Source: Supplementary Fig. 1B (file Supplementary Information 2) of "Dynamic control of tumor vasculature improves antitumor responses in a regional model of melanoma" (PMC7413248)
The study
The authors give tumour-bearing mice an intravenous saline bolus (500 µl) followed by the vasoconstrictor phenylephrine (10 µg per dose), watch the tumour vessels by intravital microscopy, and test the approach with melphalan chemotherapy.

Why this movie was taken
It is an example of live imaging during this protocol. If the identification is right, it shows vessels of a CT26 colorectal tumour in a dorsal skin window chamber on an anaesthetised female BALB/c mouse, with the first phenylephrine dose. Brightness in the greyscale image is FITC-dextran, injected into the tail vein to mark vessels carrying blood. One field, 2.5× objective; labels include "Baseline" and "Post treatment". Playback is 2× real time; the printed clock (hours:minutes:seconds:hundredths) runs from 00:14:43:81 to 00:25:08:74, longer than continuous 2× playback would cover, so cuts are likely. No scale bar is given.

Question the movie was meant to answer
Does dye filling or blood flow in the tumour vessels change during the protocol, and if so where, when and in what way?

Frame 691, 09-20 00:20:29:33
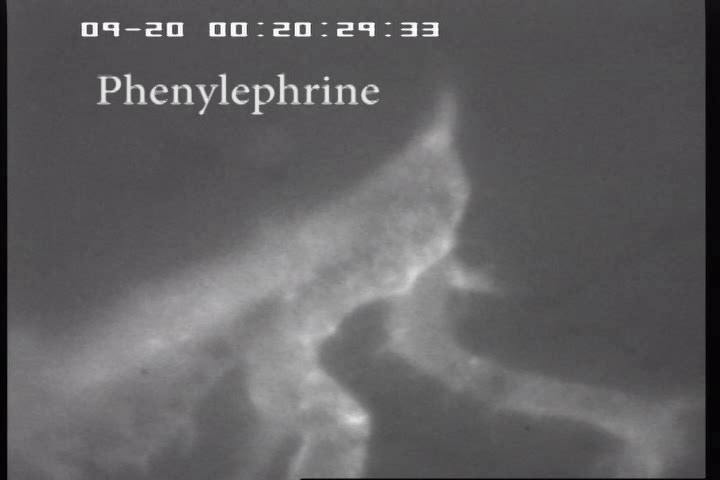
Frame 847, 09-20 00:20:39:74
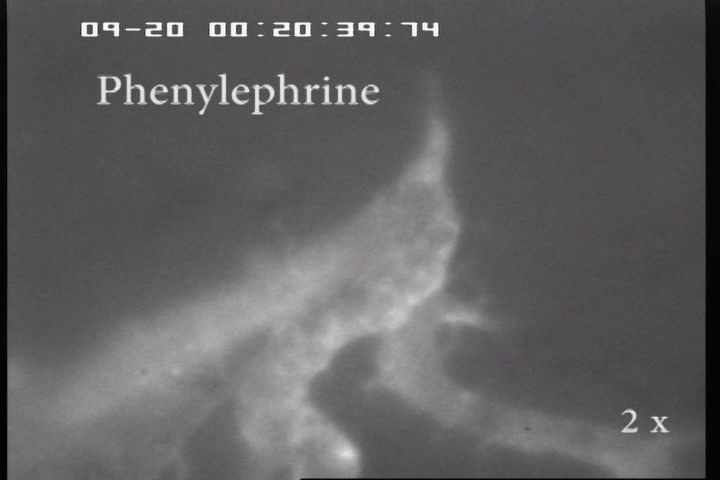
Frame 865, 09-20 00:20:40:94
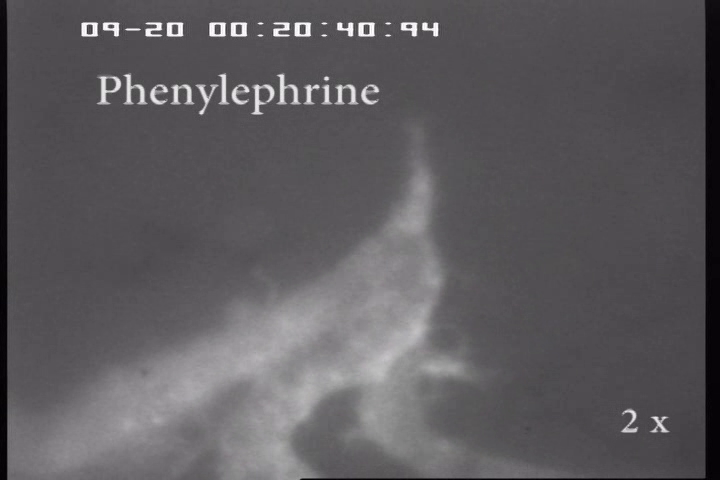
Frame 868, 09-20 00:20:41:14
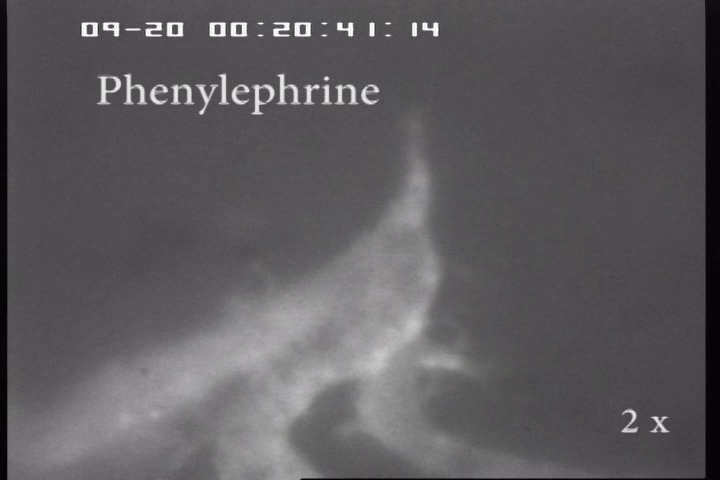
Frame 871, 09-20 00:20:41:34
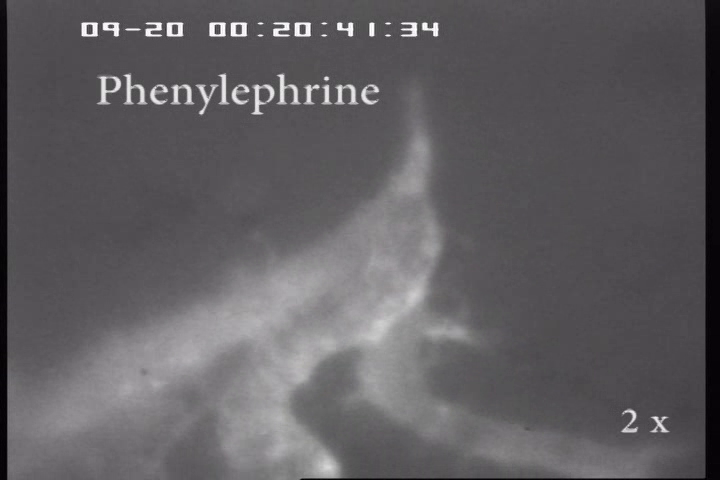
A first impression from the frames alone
One tumour vessel stalls and runs backward under phenylephrine while its neighbour speeds up. Frames: over about 19 s, mottled blood in the curved vessel slows from about 0.1 vessel widths/s, stops near 00:20:38 and then moves backward, while the winding vessel keeps running toward the same chamber at about one width/s. Knowledge: flow direction at a confluence depends on pressure differences, so a stronger inflow can stall or reverse a weaker one. Inference: the pressor response redistributes flow between joined tumour vessels instead of raising or lowering all of it. A drug given at this moment would be poorly delivered through the curved vessel even though that vessel looks full of dye. The body movement near frame 865 is only a partial explanation, because the slowing precedes it and the slow backward drift outlasts it.

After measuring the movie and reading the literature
One tumour vessel stalls while its neighbour flows
In one recording after a blood-pressure-raising drug, blood in one of two tumour vessels entering the same wide pool stopped and, near the pool, crept backward while the other kept flowing fast; the paper already reports the stop.

The tests that would show cause cannot be run on this movie: it has no pressure trace, no view of the feeding vessels and no time-matched saline recording. One that could be run went against simple redistribution: the vessel draining the pool runs at 10-20 px/s before the stall and 20-30 after it, against about 30 after the saline bolus. The contrast itself rests on one event in one animal, and 0 of the 2 other movies show it.

What is seen is clear. Two vessels enter a wide blood pool. The right one carries dye from the start; the middle one is dark and nearly still at baseline and fills after the bolus. In the bolus clip the middle vessel moves toward the pool at 6-9 px/s. In the phenylephrine clip it starts near 10, slows smoothly and stands still 8-9 s in, about clock 00:20:37-38. Its upper part then drifts back: 0-3 px before the body movement, and 7-10 px in mid-vessel and 15-17 px at the pool edge over the last 6 s. Tracks over wall and tissue mostly stay within 1 px per step, so this is not tissue displacement. The fastest backward burst coincides with the movement and is ignored. The lower limb does not reverse; it is stalled or inching forward, so the reader's 'runs backward' holds only near the pool.

The right vessel moves forward at 35-45 px/s in 7 of 7 windows, each above shuffled frames, against about 16 at baseline and 30 after the bolus. It did not slow.

The likeliest reading, about 55%, is that a stronger inflow holds the junction pressure while the weaker loses its drive. An eddy in the pool, raised outflow resistance or spontaneous intermittent flow remain possible. Poor drug delivery through the stalled vessel is untested.

In B16 both large vessels slow and reverse together, and in 4T1 two channels change direction together. So stall or reversal repeats in 2 of 2 other movies, but divergence does not.

The source paper already states that flow in this movie decreased and stopped at about 20:39:00, and reports reversal in the other two tumours. Fig. 3D shows velocity falling in 6 of 6 B16 lines, one below zero after the second dose. What is left is a detail: here the stall was selective. I did not find that in the paper or in a limited search, and ordinary network haemodynamics would allow it.

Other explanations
1. Feeder stalls and the backward motion is recirculation in the wide chamber, about 20%. For: reversal is strongest at the chamber edge and absent in the lower limb. Against: mid-vessel also moves back 7-10 px.
2. Spontaneous intermittent flow, not the drug, about 10%. For: no saline-only movie; the paper says bolus and phenylephrine alone also alter velocities (videos not shown). Against: similar stalls in the other two movies; none in this vessel's bolus clip.
3. Higher outflow resistance, as the paper proposes, stalling the weaker inflow first, about 10%. For: the drain is slower before the stall. Against: the right vessel does not slow. It overlaps the preferred reading and cannot be separated without pressures.
4. Tissue movement or registration artefact, under 5%. For: large movement at frames 856-871. Against: slowing precedes it, drift outlasts it by 6 s, wall tracks stay still.
5. Sampling alias in the right vessel, under 5%. Lags of 1-3 frames agree early (35, 40, 38), and lag 1 beats shuffled frames in 7 of 7 windows.

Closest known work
Nearest: PMC7413248 (opened, source), same movie, reports slowing and stop here and stasis/reversal in B16 and 4T1. Left as new: in this one field the neighbouring inflow did not slow, and the chamber end of the stalled vessel crept back.
PMC8823427 (opened, same group's abstract): flow increased then transiently reversed in functional vessels; no vessel-by-vessel contrast.
PMC2394288 (opened in part): AC7700 constricts host arterioles, raises blood pressure and stops tumour flow downstream; different drug, irreversible.
PMC1968475 (opened in part): angiotensin II lowers tumour flow to about 80% without changing heterogeneity in P22 tumours; tissue scale, no flow direction.
PMC2033822 (abstract opening only): nitric oxide synthase inhibition increases intermittent flow and stasis in tumour venules.

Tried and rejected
Coarse 2-D particle velocimetry gave about 0 for the right vessel: whole-pixel steps and still edges dominate, and it misses flow visible in the kymographs, so its nulls were not used. The -6 to -8 px/s burst at 11-13 s was set aside as body movement. The upper part of the post-treatment middle vessel gave noise. In the lower limb, -10 to -18 px matches between similar mottles were set aside for the shorter steps, which give 0 to +6 px. A search for divergence in 4T1 found none. Whether inflow and outflow balance could not be settled: the branch at the top was not measured reliably and depths are unknown.

